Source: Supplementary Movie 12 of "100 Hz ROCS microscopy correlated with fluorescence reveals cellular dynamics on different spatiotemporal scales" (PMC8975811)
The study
The authors develop rotating coherent scattering (ROCS) microscopy, a label-free laser-scattering method (about 160 nm resolution, 10 ms per image), and apply it to fast events in several types of living cell.

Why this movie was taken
It is part of an experiment on J774 mouse macrophages given latrunculin A, a drug that inhibits F-actin polymerization (in DMSO, about 0.4 nM final), with recording started immediately. It shows a cell region with filopodia. The single panel is a false-colour ROCS image: brightness is backscattered 445 or 405 nm laser light (which line is not stated for this movie), not a fluorescent marker. Illumination is total internal reflection, reaching about 0.2-0.3 µm above the coverslip; flat, uniform membrane scatters little. The intensity scale is probably logarithmic, as in the related figure. Frames are 10 ms apart (100 Hz); the printed clock runs from 8.00 to 10.00 s, apparently counted from drug injection. No scale bar is visible in the frames supplied.

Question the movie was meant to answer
Do the filopodia and the rest of the visible cell region change in this period after latrunculin A, and if so how, where and how fast?

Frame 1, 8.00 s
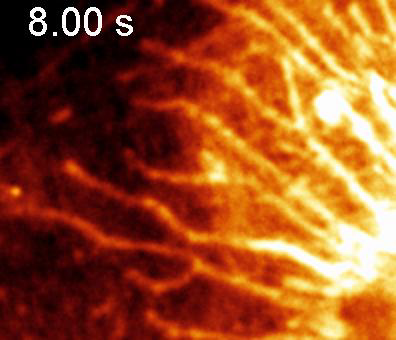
This J774 macrophage explores its surroundings with filopodia, thin membrane tubes stiffened by bundled, crosslinked actin. In filopodia generally, formins and Ena/VASP proteins add actin monomers at the tip while the bundle is drawn rearward and dismantled nearer the base, so length reflects the balance of the two. Macrophages use these protrusions to probe, adhere and pull captured particles inward. Latrunculin A sequesters monomers, so it should starve tip growth first, with existing bundles shrinking only as fast as they turn over. The stated final dose, about 0.4 nM, is far below the drug's usual affinity for monomers (roughly 0.2 µM), so a strong effect cannot be assumed.

At 8 s the filopodial array is still in place: many continuous processes fan out from the strongly scattering cell margin, and several extend well past it over the glass. Some bend, and one appears to fork or cross a neighbour, suggesting flexible shafts, perhaps held at scattered adhesions. Shafts that fade outward may be thinning or rising out of the evanescent field. A short, isolated rod beyond the tips could be a membrane remnant, debris or a filopodium touching down. Scattering does not report actin directly, and one frame cannot show whether growth has already stopped.

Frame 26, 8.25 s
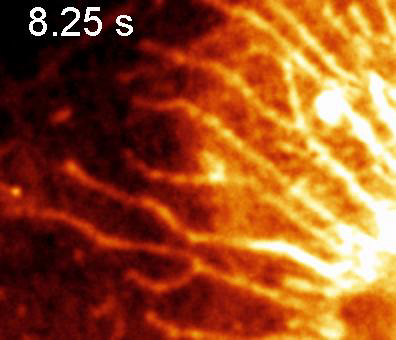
The filopodia hold their shape and reach through this quarter second. Tips, bends and the fork or crossing stay where they were, and the small brightness changes along the faint outer processes are no larger than the flicker between neighbouring images. This rules out a sudden collapse or a fast sideways sweep, but not a halt in growth. Filopodia in other cells typically lengthen or shorten at about 0.1 µm/s or less, so a tip would move some 25 nm here, well below the roughly 160 nm resolution.

The steadiness is itself informative: thin shafts free in the medium would be expected to jiggle thermally, so these are probably pinned to the glass at several points, with their actin bundles still stiff. Adhesion alone could also hold a weakened shaft in place. The isolated rod keeps its position and orientation, so it is probably attached too, which makes freely drifting debris unlikely.

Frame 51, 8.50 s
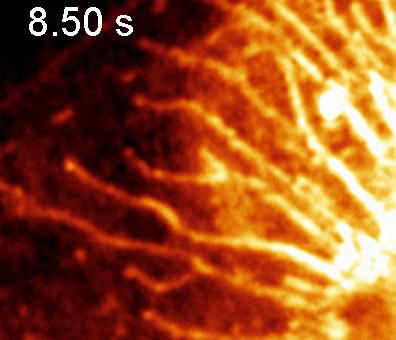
The filopodia keep their length, while the membrane along and between them shows small, fast changes. The outer tips and the isolated rod hold position, so there is still no resolvable retraction. At the far end of the longest process, however, a compact scatterer fades between about 8.26 and 8.34 s and stays dim, while the shaft beside it persists. It does so as its surroundings brighten slightly, so this is local: it has probably lifted partly out of the evanescent field, as a small vesicle, membrane bulge or attached particle could. A loss of coherent reinforcement would look the same.

Nearer the cell, one shaft brightens from about 8.28 s into a smooth, continuous curve by about 8.35 s, while the brightest stretch of the lower filopodium weakens. Dismantling and rebuilding actin bundles would hardly act this fast in opposite directions. Slight height changes in flexible spans, driven by thermal or cortical forces, fit better, suggesting that filopodia are held at discrete points with freer stretches between.

Beneath these local changes the whole field, bare glass included, brightens by roughly 15% from 8.27 to 8.45 s and has begun to dim again by 8.50 s. Glass has no biology to report, so this slow swing is probably optical. None of this requires latrunculin.

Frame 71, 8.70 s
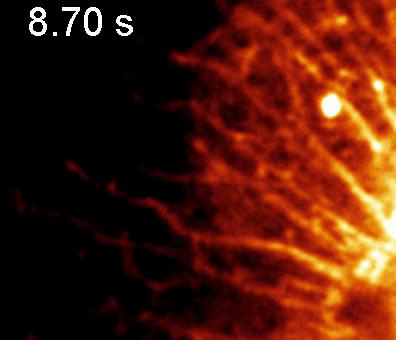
The macrophage's filopodia change abruptly, but they have not simply retracted. Scattering, already declining at 8.50 s, falls faster, with its largest single step within 10 ms at 8.55 s. The glass and the isolated rod dim too, so much of this must be optical (focus, illumination or refractive index as solutions mix). It is not uniform: between 8.45 and 8.57 s the outermost structures lose nearly twice as much display brightness as equally bright ones nearer the cell, so the periphery may also be leaving the evanescent field first. The outer tips fade in place: the long filopodium still ends where it did, with gaps along its shaft.

Local remodelling appears on top of this. Small knobs appear on the outer shafts at about 8.57-8.63 s, some persisting, and a short side process seems to link two lower filopodia. The long diagonal filopodium over the cell's outer zone breaks into spots, while the one running to the lower margin stays continuous. Membrane tubes probably ripple, bulge or partly detach as tension, adhesion or actin support alters. Latrunculin could contribute by weakening cortex and bundles, but monomer sequestration alone should hardly dismantle stable bundles in 0.15 s. A mechanical or osmotic disturbance from drug addition remains plausible, although the paper's cell given DMSO alone shows no comparable event (Supplementary Movie 16).

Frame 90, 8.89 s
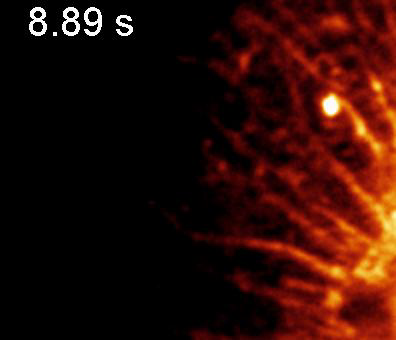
The macrophage's outermost filopodia drop out of detection here, but they are still in place. Their distal tips stay in position while fading over about 0.1 s, and the lower side link disappears too. An edge-enhanced version of the same recording (Supplementary Movie 13) still traces the outer shafts to their original tips at 8.89 s, so the weak processes have fallen below this display's threshold rather than been reeled in. The long filopodium at the lower margin likewise keeps its curve as its bent outer part almost vanishes. The cell interior dims as well. Yet in a wider view of this cell (Supplementary Movie 15) its opposite margin brightens in these same tenths of a second, so a simple loss of laser power is not enough; a change in focus or illumination angle, or a lifting or tilting cell, would fit.

The round, very bright body stays put, arguing against a sideways shift of the whole cell. Beside it, one shaft changes from nearly straight to curved and gains a bright knob within about 20 ms, by 8.83 s; the knob is still there at 8.89 s. That is probably a local bend, bulge or height change in a slackening or pushed tube. The thin outer cell zone becomes patchier, perhaps as membrane ripples or lifts unevenly. Latrunculin is not needed to explain either change.

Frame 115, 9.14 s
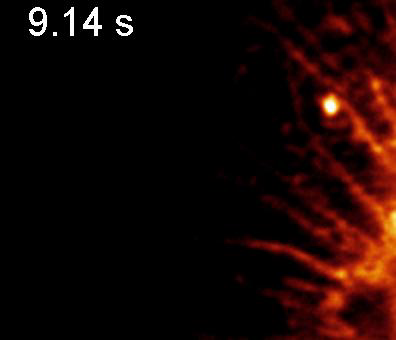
The macrophage's thin outer zone now fades from the outside inward on this display, while its inner filopodia keep their courses. The lower filopodium has not shortened as it appears to: a faint spot lingers at its earlier visible end after the stretch behind it dims, and the remaining shaft keeps the same curve. In the edge-enhanced version of this recording (Supplementary Movie 13), the outer filopodia that are already invisible here still reach their original tips at 9.14 s. The apparent retreat of the periphery is therefore mainly weak structures sinking below the display threshold, not filopodia being pulled in.

The interior and the very bright body also dim. Inner structures of equal brightness dim almost equally, as a shared optical decline would produce; the outermost membrane loses up to about half as much again, so it may also be lifting from the glass or flattening, or illumination may be falling unevenly.

The knob beside the bright body weakens, its shaft straightens, and a small triangular spur stands where the knob was by about 9.04-9.14 s. The bend was therefore reversible, probably a local change of height or shape that left a membrane fold or side bulge. The surviving shafts give no sign that latrunculin has dismantled their actin bundles.

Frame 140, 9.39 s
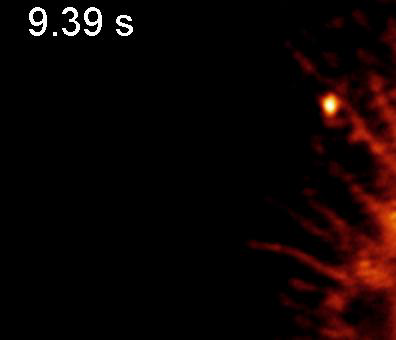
The macrophage now loses its outer filopodia in earnest, and it loses them in place. They are already too faint for this display, but in the edge-enhanced version of the recording (Supplementary Movie 13) they reach full length at 9.19 s and dissolve between about 9.20 and 9.40 s, segment by segment, without their tips moving inward. The isolated rod on the glass holds its edge contrast over the same interval, so a shared optical decline does not explain this. The shafts have probably lifted from the glass or lost the dense core that scatters light; scattering cannot tell which.

Here the surviving inner filopodia stay on their original paths. The lower filopodium's visible end recedes by about two shaft widths, some 0.4 µm, but only along its faintest stretch: its brighter part shortens by less than 0.1 µm and its bend does not slide inward. That is dimming past a threshold, not retraction above 1 µm/s.

The basal zone dims too, and a compact bright spot at the lower filopodium's root merges into it by about 9.31 s. A membrane fold or adhesion there may be flattening or lifting, but optical decline could suffice. The faint crescent under the very bright body and the spur on the neighbouring shaft stand out more as their surroundings darken; neither is new. Loss of actin bundles to latrunculin remains unproven.

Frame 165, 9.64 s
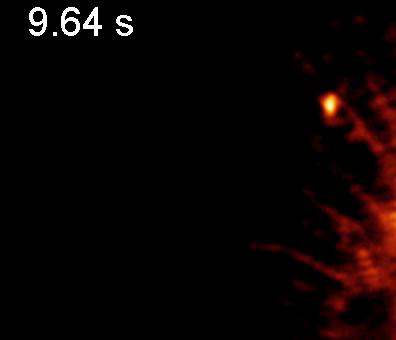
The macrophage's longest remaining filopodium holds its length: its visible end and bend stay in place while the shaft dims and narrows, so nothing is drawing it in. The two filopodia above it break up differently. One is reduced to faint spots by about 9.52 s, while the other leaves a spot near its former tip as its outer shaft fades.

Near the roots, diffuse scattering resolves into a small branched mesh, recognisable by about 9.48 s and clearer by 9.60 s. It emerges mostly because the diffuse light between its strands falls, so it may be membrane folds or root branches that were already there, with at most a slight strengthening after 9.48 s. The lower filopodium's root shows a row of closely spaced spots that keep fixed positions about 0.17 µm apart. That is close to the resolution limit and to half the wavelength of 445 nm light in water, so coherent interference is a likelier cause than rippling membrane. Remodelling of the basal membrane is therefore possible but not shown. Latrunculin might soften the cortex, but the surviving shaft shows no buckling or collapse that would reveal a failed actin bundle.

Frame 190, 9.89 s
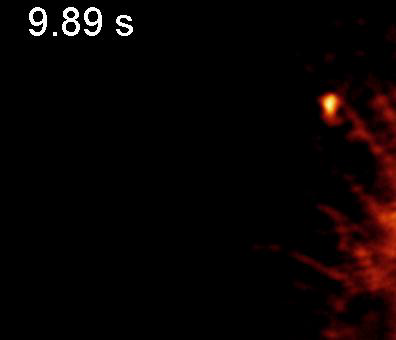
The macrophage's longest remaining filopodium appears to part at its bend, but the weak point is old. A gap is visible there by about 9.72 s, yet that stretch was already dimmer than its neighbours, by nearly the same step on the display, when the whole shaft was bright. As the filopodium dims overall, its faintest stretch simply crosses the detection limit first. The weak stretch probably lies slightly higher above the glass or scatters less, without changing now. Beyond it, the shaft dims to two faint spots, the outer one still near the earlier visible end. A shaft being reeled in would not leave its tip behind. Two spots on a shaft fading through the detection limit are no evidence of pearling.

The straight inner shaft keeps its course, as does the filopodium above, while a faint detached spot beyond that one flickers in and out. The branched basal mesh persists, so it was not momentary flicker. The crescent under the very bright body has become continuous with it, giving the body a downward extension that holds or brightens slightly while the thin processes fade. The body itself stops dimming too. A uniform optical decline would not produce this, so membrane or an attached particle has probably moved nearer the glass here.

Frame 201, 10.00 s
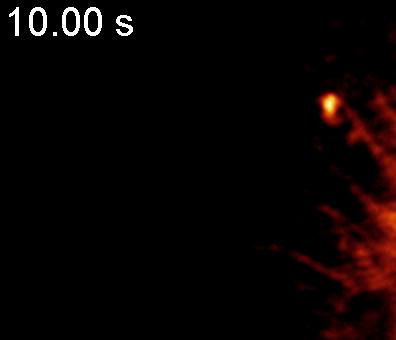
The macrophage ends the recording with several filopodia still in place on their original courses. The uppermost of the three lower filopodia alternates between a beaded and a nearly continuous look: spotted at 9.89 and 9.94 s, almost smooth at 9.98-10.00 s, its bright points fixed throughout. A tube whose beading was irreversible, or whose actin core had failed, would not be expected to recover this fast. Flicker in a very weak signal, small height changes or shifting interference fit better.

The longest filopodium keeps its inner shaft and the gap at its bend, while its outermost spot nearly disappears and the next stays put, again without inward movement. The dimming has almost levelled off, and the bright body holds its signal.

Over these two seconds, the cell loses its visible periphery from the outside inward and largely in place. Membrane lifting, weakened cortical support and optical decline may all contribute. The paper's cell given DMSO without the drug keeps its filopodia for 18 s, which points toward latrunculin (Supplementary Movie 16). But in the drug-treated recordings the light from glass and from an out-of-focus ring disappears along with the filopodia, so one cell of each kind cannot separate the drug from an optical disturbance.

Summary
Macrophage filopodia are membrane tubes stiffened by actin bundles, which in filopodia generally grow at the tip and turn over toward the base. Latrunculin A sequesters actin monomers, so it should stop growth before it shortens stable bundles. From 8.00 to 8.50 s the array keeps its reach, with only small local changes in the shafts, probably height shifts of flexible spans between adhesions. A slight brightening of the whole field turns to dimming at about 8.46 s, with a sharp step at 8.55 s. Cell, glass and an isolated rod all dim, so part of this is optical, but the periphery loses most. The outer filopodia drop out of view by about 9.14 s. An edge-enhanced version of the recording (Supplementary Movie 13) shows them still full length at 9.19 s and dissolving in place between about 9.20 and 9.40 s, while the rod keeps its contrast. Inner shafts then dim, become gapped and flicker, and a branched mesh is unmasked at their roots. Several inner shafts still follow their original courses at 10.00 s. Lifting from the glass, a weakened cortex or actin core, and optical decline could all contribute.

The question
The movie answers this partly. The visible region clearly changes: 8.00 and 8.50 s show an almost unchanged array, 9.14 s shows the periphery gone from view, and 9.64 and 10.00 s show slower loss among the inner filopodia. The decline starts near 8.46 s and drops at 8.55 s. Loss of the outer shafts beyond that shared decline comes later, within about 0.2 s from 9.20 s. Tips fade where they are; the lower filopodium's apparent 0.4 µm retreat by 9.39 s affects only its faintest stretch. The authors title the movie retraction of filopodia backbones, but inward movement is not visible here, and scattering does not identify actin. A cell given DMSO alone stays unchanged from 2 to 20 s (Supplementary Movie 16), which favours a drug effect, but the optical disturbance also occurs only in the drug-treated recordings. The cause stays open.

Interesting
The outer filopodia outlast their disappearance from this display by about 0.3 s, then dissolve in place while the rod on the glass keeps its contrast. They may peel off the glass or lose their dense core. Confidence that this is a real cellular change is moderate; F-actin and membrane labels imaged together with ROCS would separate the two.

Glass light and an out-of-focus ring away from the cell fade with the filopodia, while the opposite margin of the same cell brightens (Supplementary Movie 15). A change of focus or illumination angle on injection could act together with a lifting cell. I am fairly sure the optics contribute; fixed beads on the glass, a focus lock and repeated DMSO-only injections would show how much.

One shaft beside the very bright body bends and gains a knob within about 20 ms, by 8.83 s, then straightens and leaves a triangular spur by about 9.14 s that lasts to 10.00 s. It could be a membrane bulge on a tube whose tension drops, or a change of height. I am fairly sure it is local, but unsure of its identity; membrane-tension probes would test this.

